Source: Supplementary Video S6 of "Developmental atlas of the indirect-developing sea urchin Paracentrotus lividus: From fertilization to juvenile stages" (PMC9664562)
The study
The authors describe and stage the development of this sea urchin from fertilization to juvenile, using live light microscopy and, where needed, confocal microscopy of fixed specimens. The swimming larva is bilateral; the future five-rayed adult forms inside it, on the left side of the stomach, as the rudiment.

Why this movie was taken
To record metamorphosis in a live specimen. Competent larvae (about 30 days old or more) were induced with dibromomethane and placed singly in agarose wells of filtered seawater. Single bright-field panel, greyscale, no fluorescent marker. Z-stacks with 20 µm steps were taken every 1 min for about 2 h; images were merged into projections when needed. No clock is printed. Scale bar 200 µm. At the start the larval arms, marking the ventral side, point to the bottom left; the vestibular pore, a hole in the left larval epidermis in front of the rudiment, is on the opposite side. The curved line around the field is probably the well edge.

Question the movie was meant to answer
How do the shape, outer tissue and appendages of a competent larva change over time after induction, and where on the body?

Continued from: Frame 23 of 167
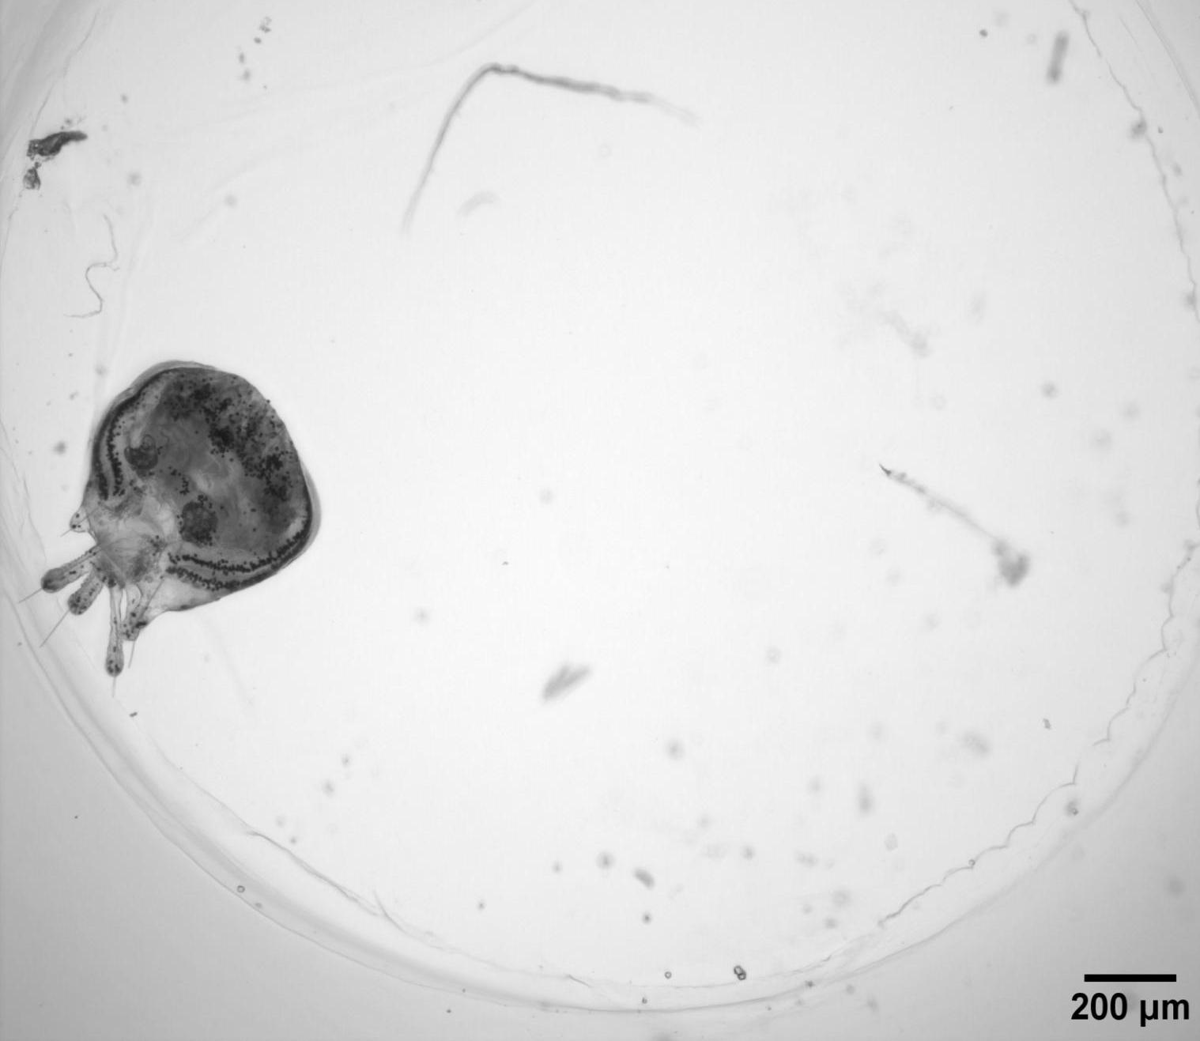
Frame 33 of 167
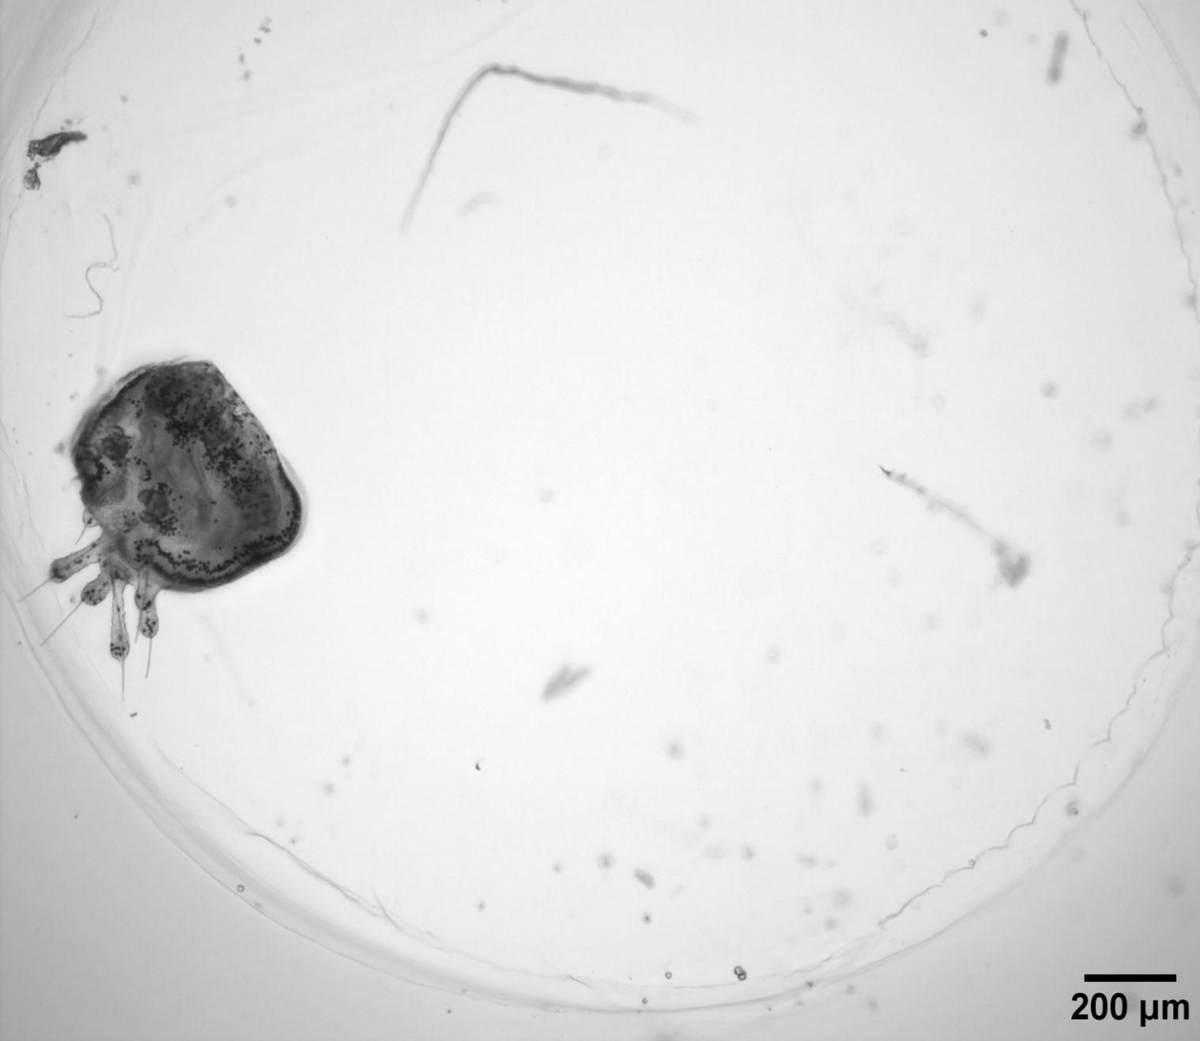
The larva has begun withdrawing its arm epidermis in earnest, so dismantling of the larval body precedes any lasting emergence of the rudiment. On the two arms nearest the wall, the rod tips stay almost in place while the clubbed epidermis slides about 35–45 µm toward the body; on the longest arm, the bare rod roughly doubles, from about 50 to 90 µm. This makes foreshortening an inadequate explanation. The thin web beside the fourth arm is drawn in, mostly between frames 26 and 28, leaving that arm standing free. Epidermal contraction probably gathers the tissue into the body. Cell death in the larval arms accompanies settlement in other sea urchins (PMC3460732), but by itself it would not explain intact clubs sliding along their rods within minutes.

The body is compacting too: the pale area at the arm bases narrows, and the flank next to the wall darkens and folds, although shifted pedicellariae show that roll contributes. The pore side flattens between angular shoulders and its gap still opens intermittently, perhaps as the rudiment pushes beneath, but no tube foot or spine clearly emerges.

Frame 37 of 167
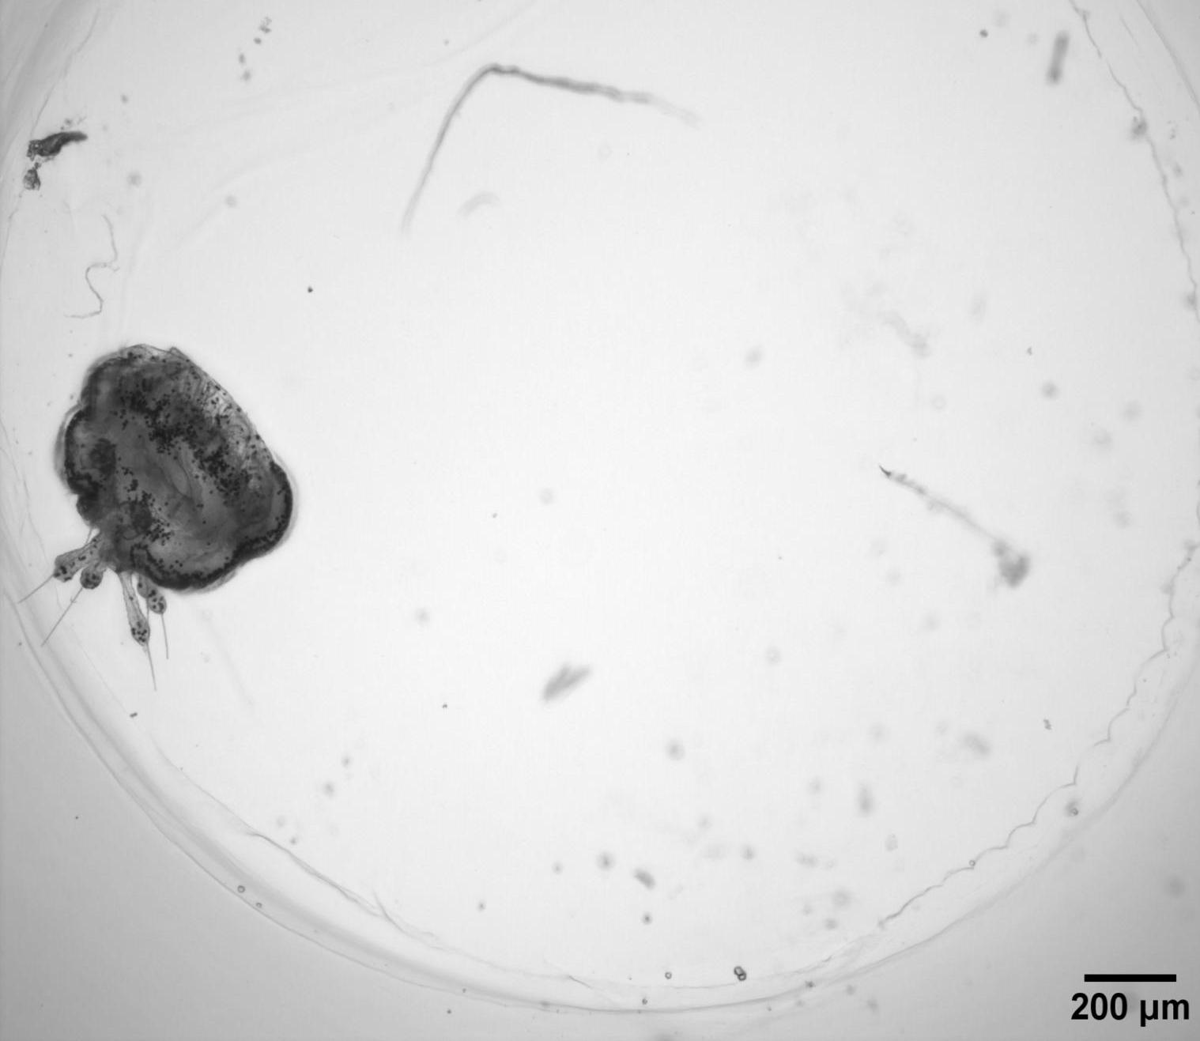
The larval epidermis is now contracting unevenly around the body while the arms keep stripping. The pale shoulder beside the wall-side pedicellaria darkens, that flank puckers into lobes, and the swimming bands buckle inward at the ventral margin. The lobing looks strongest in the last minute, but the body also swings nearly 10° then, which brings folds into profile, so the rate of buckling is uncertain. The two pedicellariae keep nearly the same spacing, so a large roll is unlikely. Persistent ciliary blur suggests that the tissue is being drawn up while its cilia still beat.

Arm withdrawal continues slowly: on three arms the bare rod lengthens by roughly 10–20 µm, while the longest arm swings at its base.

On the pore side, a pale, wrinkled area broadens between the dark shoulders. A rounded outline appears there, fades and returns within minutes, possibly a tube-foot disc pressing beneath the rim, though a fold of epidermis could look similar. Contraction elsewhere may be pulling the pore open, raising pressure on the rudiment, or both, but no appendage yet stands clear of the epidermis.

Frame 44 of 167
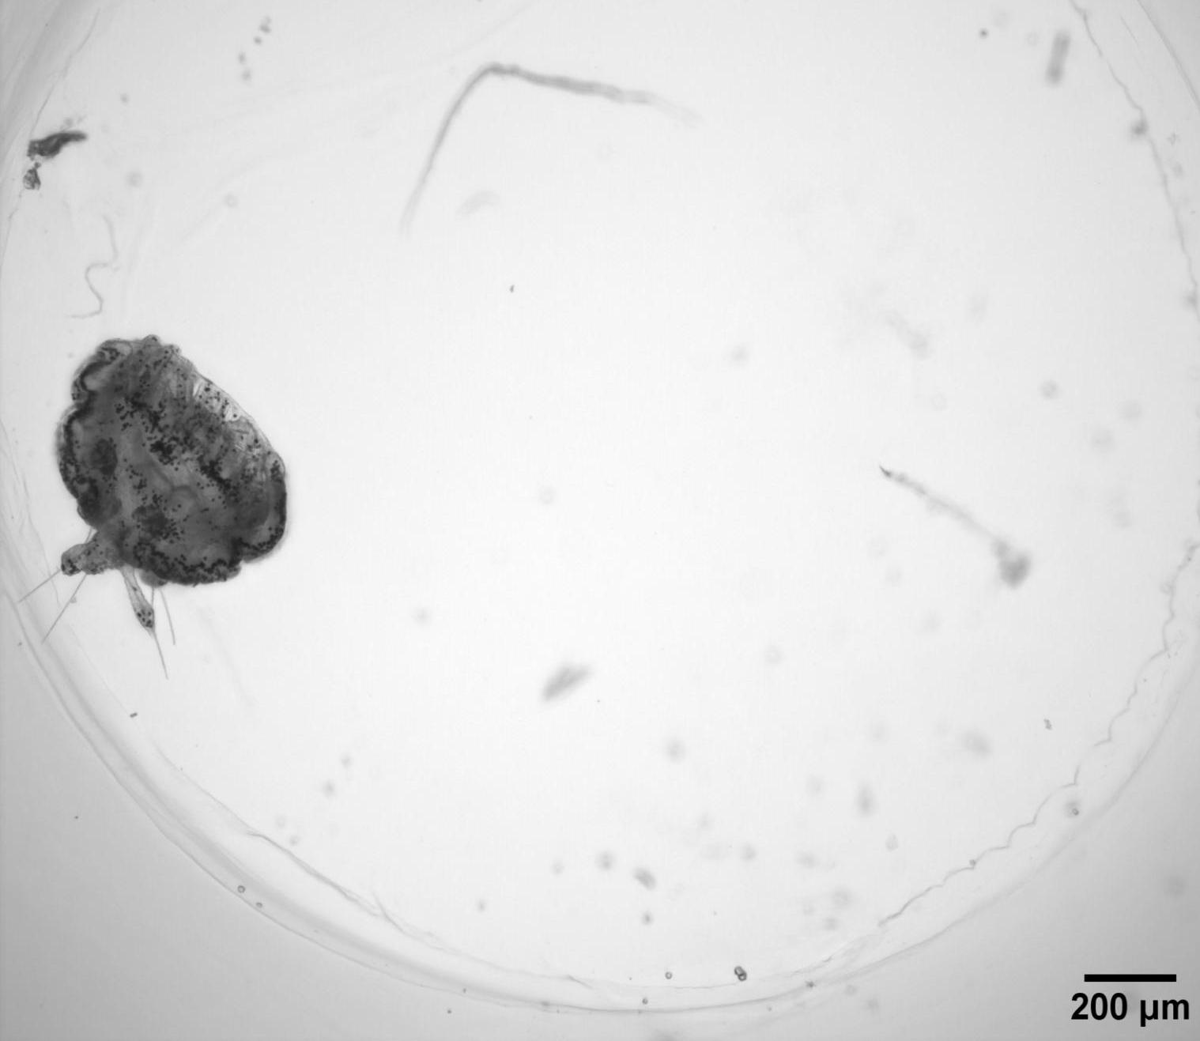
The juvenile is now reaching out repeatedly while the larva strips its arms, so emergence and larval collapse overlap. At the shoulder of the pale pore area farther from the longest arm (the far shoulder), a low peak becomes a square-ended stub about 60 µm long by frame 40, shortens by 41, and is followed at 42 by a hooked stub with a broadened end. A minute later a blunt lump and a narrow, tapered, pigment-spotted peg stand side by side before both shrink to low bumps. Three outward strokes in four minutes fit tube feet extended by fluid pressure and withdrawn by muscle; the tapered peg looks more like a juvenile spine. Contracting epidermal folds remain possible.

Arm withdrawal is uneven. The short arm beside the longest loses its epidermis within about three minutes, leaving a bare rod, while the two wall-side clubs draw together into one mass. The longest arm keeps its covering.

The swimming bands have buckled into tight lobes, and the ciliary fringe has thinned. The body rocks back by several degrees at frame 38 and forward again at 39, unless those frames are stored out of order, and is then nearly still. A weakening beat would fit both. Body size barely changes here, so epidermis is being gathered around the rudiment rather than lost.

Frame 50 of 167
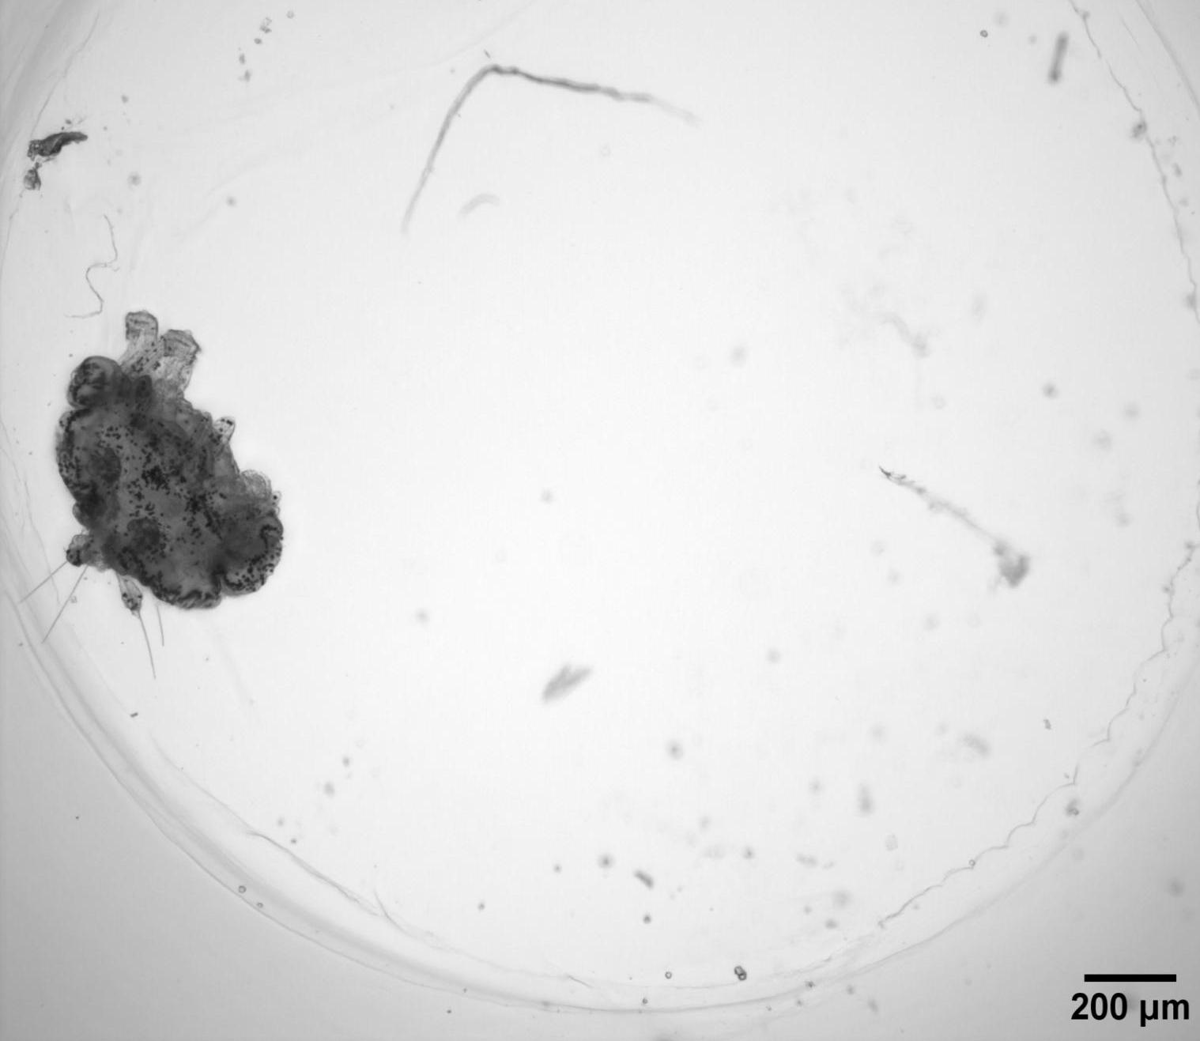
The rudiment is now emerging through a widely opened vestibule, and its tube feet are working as separate organs. One with a narrow stalk and flat disc stands out toward the near-ventral shoulder in frame 47, then withdraws within a minute. By frame 50 two others reach about 100 µm from the far shoulder, where the first stubs appeared. The stalk-and-disc form settles the earlier doubt: these are tube feet, not epidermal folds. Fluid from the water vascular system probably extends them and stalk muscle shortens them. Smaller pegs between them may be juvenile spines.

The thin epidermis that spanned the pore side gaps by frame 45 and is largely drawn back by frame 50, leaving a ragged, hollowed margin between thick, curling lobes. The pedicellariae barely move, so contraction of the rim explains this better than roll. The arms keep stripping: the longest arm's bare rod gains roughly 45 µm, and the wall-side club shrinks toward the body. Emergence and epidermal collapse are now advancing together on opposite sides.

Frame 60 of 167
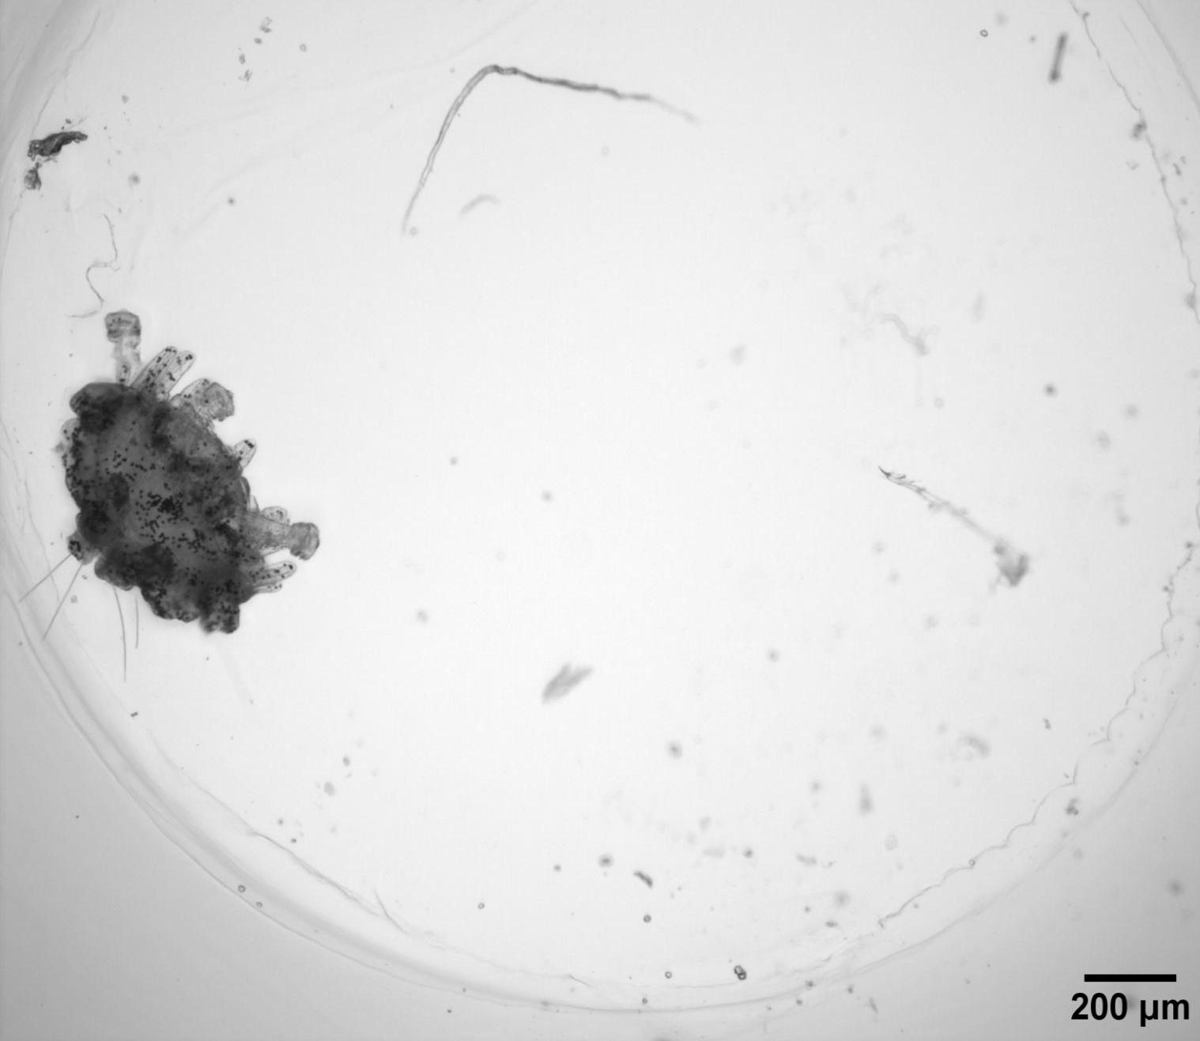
The juvenile's spines are now staying exposed while its tube feet keep cycling, because the larval lobes that hid them are drawing back. By frame 51 clear, tapered pegs already stand at both shoulders. Between frames 53 and 55 the thick pigmented lobe at the near-ventral shoulder crumples toward the ventral side, and more pegs fan out from beneath it. Their nearly constant shape supports the earlier guess that they are spines, stiffened by skeleton and uncovered rather than newly grown.

Tube feet behave differently. At frame 52 three are out together, the longest about 180 µm; a minute later all three are short, some showing only a rounded disc. Such a joint withdrawal hints at a shared signal or shared fluid supply, or a common disturbance, on top of each foot's own muscle. By frame 60 feet extend at both shoulders again, probably searching for a surface, though none visibly anchors the body.

On the ventral side, the longest arm's epidermis is drawn into the body by about frame 57, leaving its rods behind. The swimming-band margin breaks into small, dark folds, which fits continued contraction and compaction of larval tissue.

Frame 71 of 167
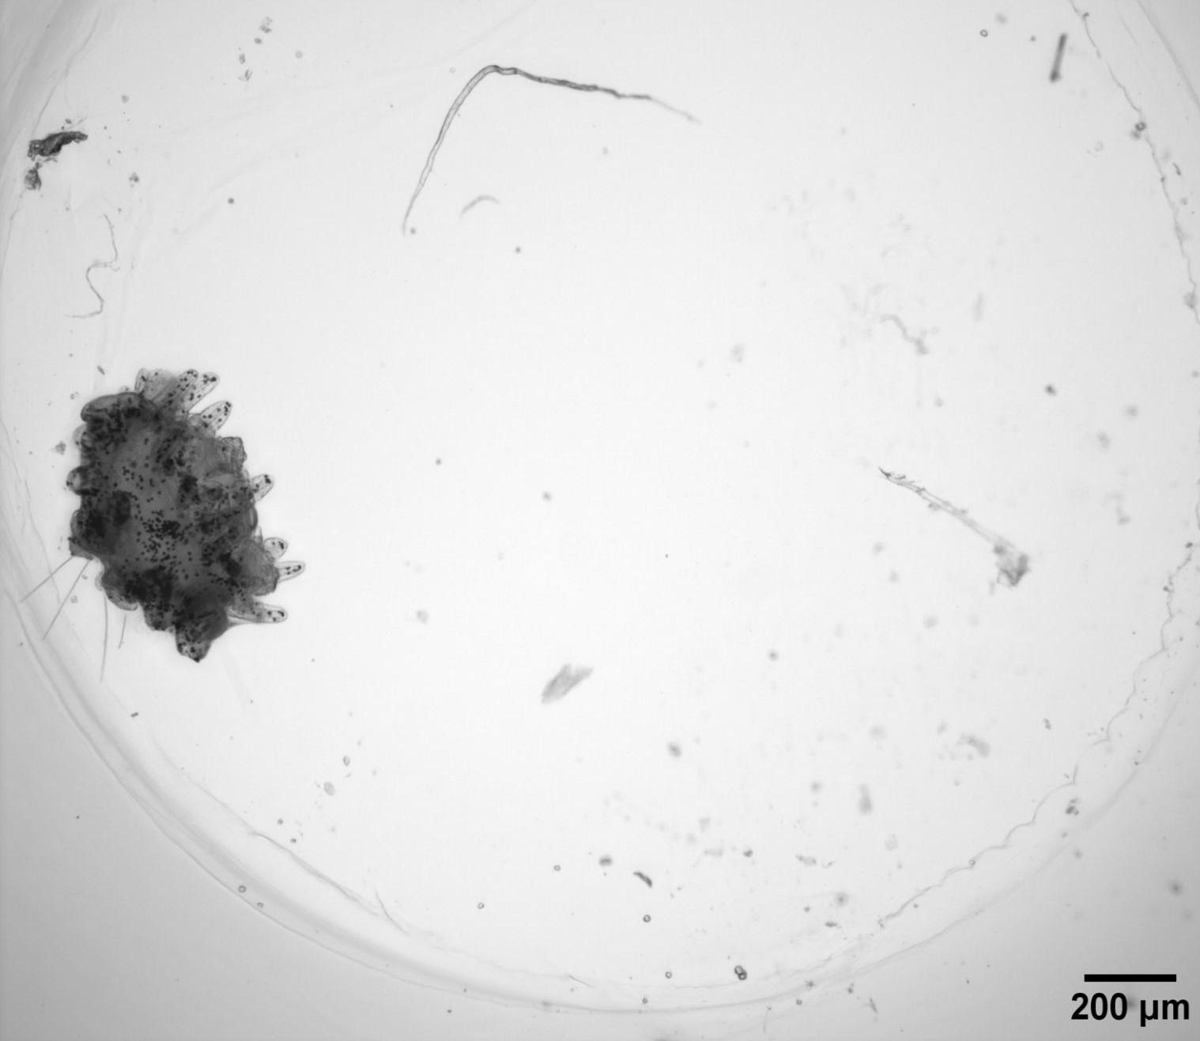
The juvenile first reaches farther, then pulls its tube feet in and keeps them mostly short, while its exposed spines hold their length. At frame 61 three feet are out at once, at both shoulders to about 200 µm and between them to less; one minute later all three are short. This is the second joint withdrawal, so the feet are probably not wholly independent: shared nerve input, fluid supply or a common disturbance may act on all of them. Separate control shows as well. The far-shoulder foot re-extends alone at frame 63, one foot between the shoulders bends across the body and shows its disc nearly face-on at frame 64, and the near-ventral foot pushes partway out around frames 64, 66 and 68–69. None visibly anchors the body.

Withdrawal of one foot leaves the spines at the far shoulder in clear view, and spines there and at the near-ventral shoulder form a more continuous row along the margin. The body turns slightly while the bare rods' outer ends barely move, so they pivot at their bases. A dark ventral lobe becomes a narrower point, perhaps contracting larval epidermis, although this turn contributes. Overall body size changes little, so visible collapse has slowed.

